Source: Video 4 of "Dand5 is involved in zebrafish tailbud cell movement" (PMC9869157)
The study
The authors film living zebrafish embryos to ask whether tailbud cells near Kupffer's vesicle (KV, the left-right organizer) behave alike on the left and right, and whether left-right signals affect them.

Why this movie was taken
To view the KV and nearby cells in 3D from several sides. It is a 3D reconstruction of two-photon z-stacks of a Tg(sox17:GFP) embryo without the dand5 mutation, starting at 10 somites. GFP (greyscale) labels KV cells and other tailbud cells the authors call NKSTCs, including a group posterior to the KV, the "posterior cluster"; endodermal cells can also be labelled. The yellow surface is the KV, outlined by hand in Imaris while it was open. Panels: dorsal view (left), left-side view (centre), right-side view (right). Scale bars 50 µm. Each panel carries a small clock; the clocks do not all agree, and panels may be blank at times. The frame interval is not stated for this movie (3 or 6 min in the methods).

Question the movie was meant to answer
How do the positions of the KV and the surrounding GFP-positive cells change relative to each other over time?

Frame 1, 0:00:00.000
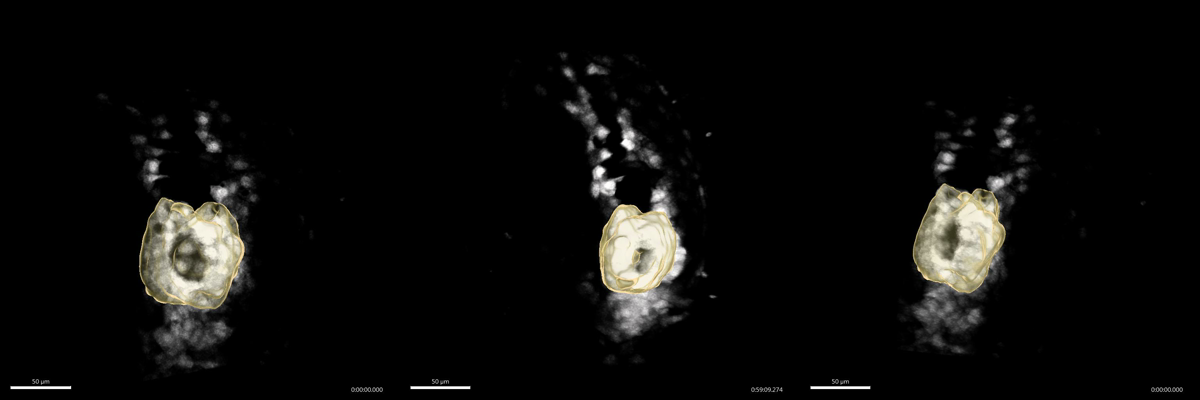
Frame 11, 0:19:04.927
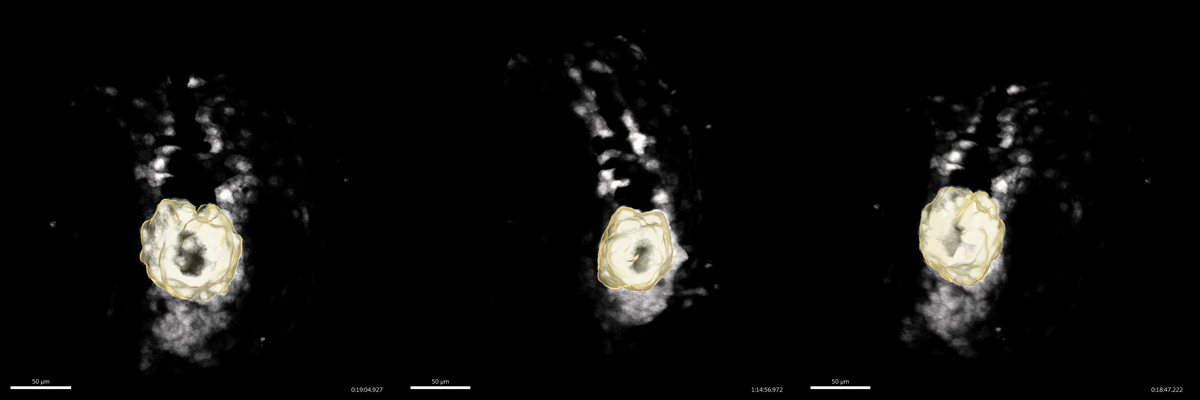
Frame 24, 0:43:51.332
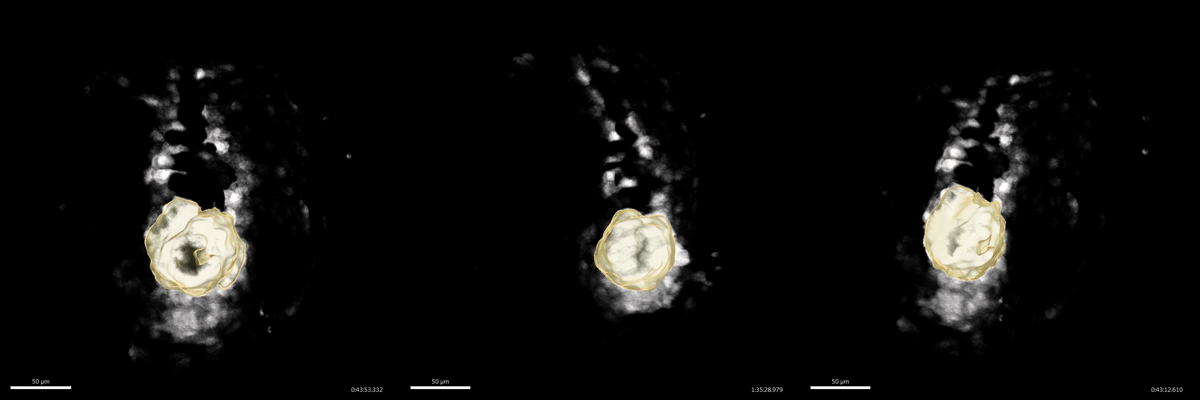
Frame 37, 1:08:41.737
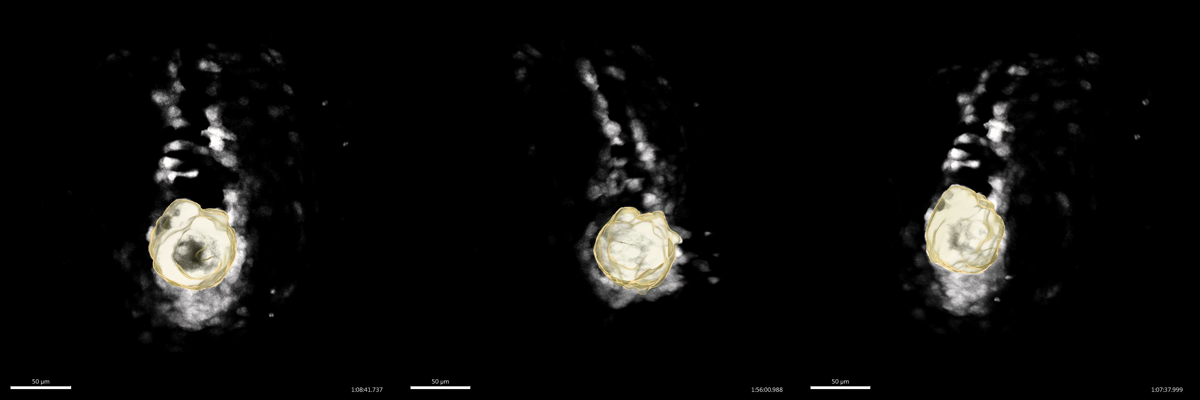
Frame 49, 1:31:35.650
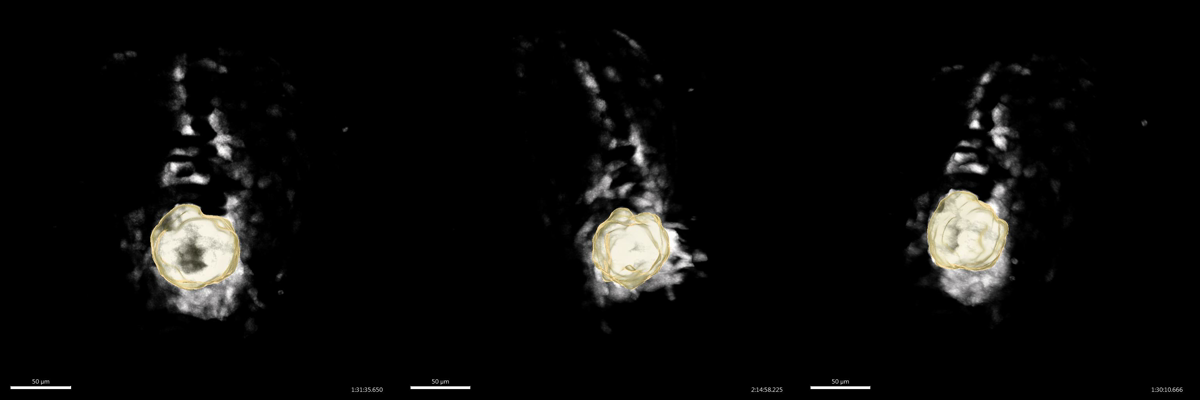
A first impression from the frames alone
A bright lump against the KV wall opens into a fan of radial, club-shaped cells more than an hour before the KV is scored closed. Seen: at left-panel clock 0:59-1:30 a compact lump, nearly as bright as the KV wall, sits just outside the surface. From about 1:40-2:10 it resolves into slender bodies pointing outward, and by 2:46-3:18 several have rounded outer ends and thin inner tails. The surface ends only at about 3:00. Established: KV cells are reported to become migratory after collapse. Inference: either some wall-like cells leave or extend before collapse, or these are neighbouring cells being parted by the KV. The club shape fits outward movement with a trailing tail, but also stretching of cells still attached to the mass.

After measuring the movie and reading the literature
A fan's outermost cell came from behind
Beside an embryonic fluid-filled organ, a bright lump seems to burst into a fan of cells, but the one fan cell that could be followed back came from a separate group behind the organ that the authors already describe; where the others came from stays open.

The first reader saw a bright lump against the right-hand edge of Kupffer's vesicle (KV) in the left-side view and, later, a fan of club-shaped cells in the same place, and suggested that one became the other. No marker or raw stack here can show which cells are KV epithelium, so identity and cause stay untested. Both structures are visible.

The movie repeats frames: the centre panel holds 24 distinct images about six minutes apart. Its clock agrees with the others, since the drawn surface ends at about 3:00 in all three.

Of six fan bodies followed backwards, one, the outermost club, could be taken to a source. It is already outside the lump at the start, as a dim body joined by a thin tail to the posterior cluster. Relative to the KV centre it shifts about 45 um anteriorly and 15 um sideways. Whether it crawls or the KV moves past it cannot be settled. Three bodies were lost. The two inner fingers at frames 44-51 link to the lump's lower lobe, which favours the reader, though through a brightness drop beside a dimmer neighbour.

The lump keeps its distance from the KV centre for 29 frames, then splits into two lobes; its overhang grows briefly at frames 44-51. A wall blob at the level of the upper lobe links at a near-fixed offset through frame 67. At frame 36 the hand-drawn surface bulges over this lobe, and at frame 40 it lies outside again. I infer KV wall that the contour missed.

Other movies, judged by eye, show fans beside a compact KV in three of four. In the dand5 mutant, cells leave the cluster on both sides, and two tailed cells stay beside the right wall for 40 min. The wild-type dorsal movie shows side fans from about 150 min. None shows a lump opening, but none has this viewing angle.

The source paper says cells leave the posterior cluster as the KV approaches, marks this fan with right-side arrowheads in Fig 2C at 72-174 min, and marks a wall-adjacent cell in Fig 5A. Later work describes KV-derived cells sprouting after collapse, a similar look at a later time.

Conclusion: a fan before closure is published. For the outermost cell the 'opening lump' is an overlap of two structures; for most of the fan this is likely but unproven, and a small early contribution from KV wall remains possible. Low interest.

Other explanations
1. KV epithelial cells from the lump's lower lobe extend or leave before collapse as the inner fingers. For: wall-like brightness, overhang up from 7-14 to 16-19 px at f44-51, tip up from 49-52 to 57-60 px, and 2 of 2 inner fingers linking to the lobe. Against: brightness drops 254 to 174 at f32-36 with a dimmer neighbour present, and overhang falls to 3-10 px at f55-63. About 0.2.
2. The fan appears only because the drawn surface shrank. For: right edge recedes from 279 to 249 px, of which about 20 px is a whole-panel jump near f59. Against: the club moves about 45 um anterior relative to the KV centre and is outside the surface from f2. Contributes; alone, under 0.05.
3. Stretched cells still attached to the mass. For: thin tails at f2-10 and f78-88. Against, for the club: a dark gap between it and the wall at f17-40. Not tested for the inner fingers. About 0.1.
4. Endodermal cells. For: also GFP labelled. Against: the club starts at the compact cluster; the paper calls endodermal cells larger and dispersed. About 0.05.
5. Drift or display artefact. The jump near f59 moves everything together; repeated frames affect timing only. Under 0.03.

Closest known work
PMC9869157 (source; passages and Figs 1, 2, 5 opened) is nearest: same cells, view and timing before the surface ends. Left over: the unmentioned lump and the origin of 2 inner fingers.
PMC12211557 (opened by passages): in Tg(sox17:EGFP) and Tg(dand5:EGFP), KV-derived cells converge, the KV collapses around 14 somites, and cells sprout directly after collapse. Same look, but after collapse; sox17:GFP alone cannot tell KV cells from NKSTCs.
Ikeda et al. 2022 (Dev Growth Differ): not opened, known only as cited there, for KV cells undergoing EMT and joining notochord and somites.
PMC4958335 (abstract only): Eph/ephrin signalling keeps dorsal forerunner cells from mixing with neighbours, earlier stage.

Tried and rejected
Smoothed (sigma 1.5) peak linking lost the club backward at f44, and forward from f2 it jumped to an inner finger at f40-44; less smoothing and a seed at f40 gave the track I keep, so the seed was chosen after a failure. A backward track seeded at f55 switched at f44 to a small bright speck and was discarded; that speck also came from below. Backward links of the upper club failed at f55, the lower-right club at f63, the low body at f36 and the dim anterior finger at f21. Lump-seeded forward linking failed at once. True wall brightness could not be measured under the yellow overlay. Panels were matched in 3D by eye only.

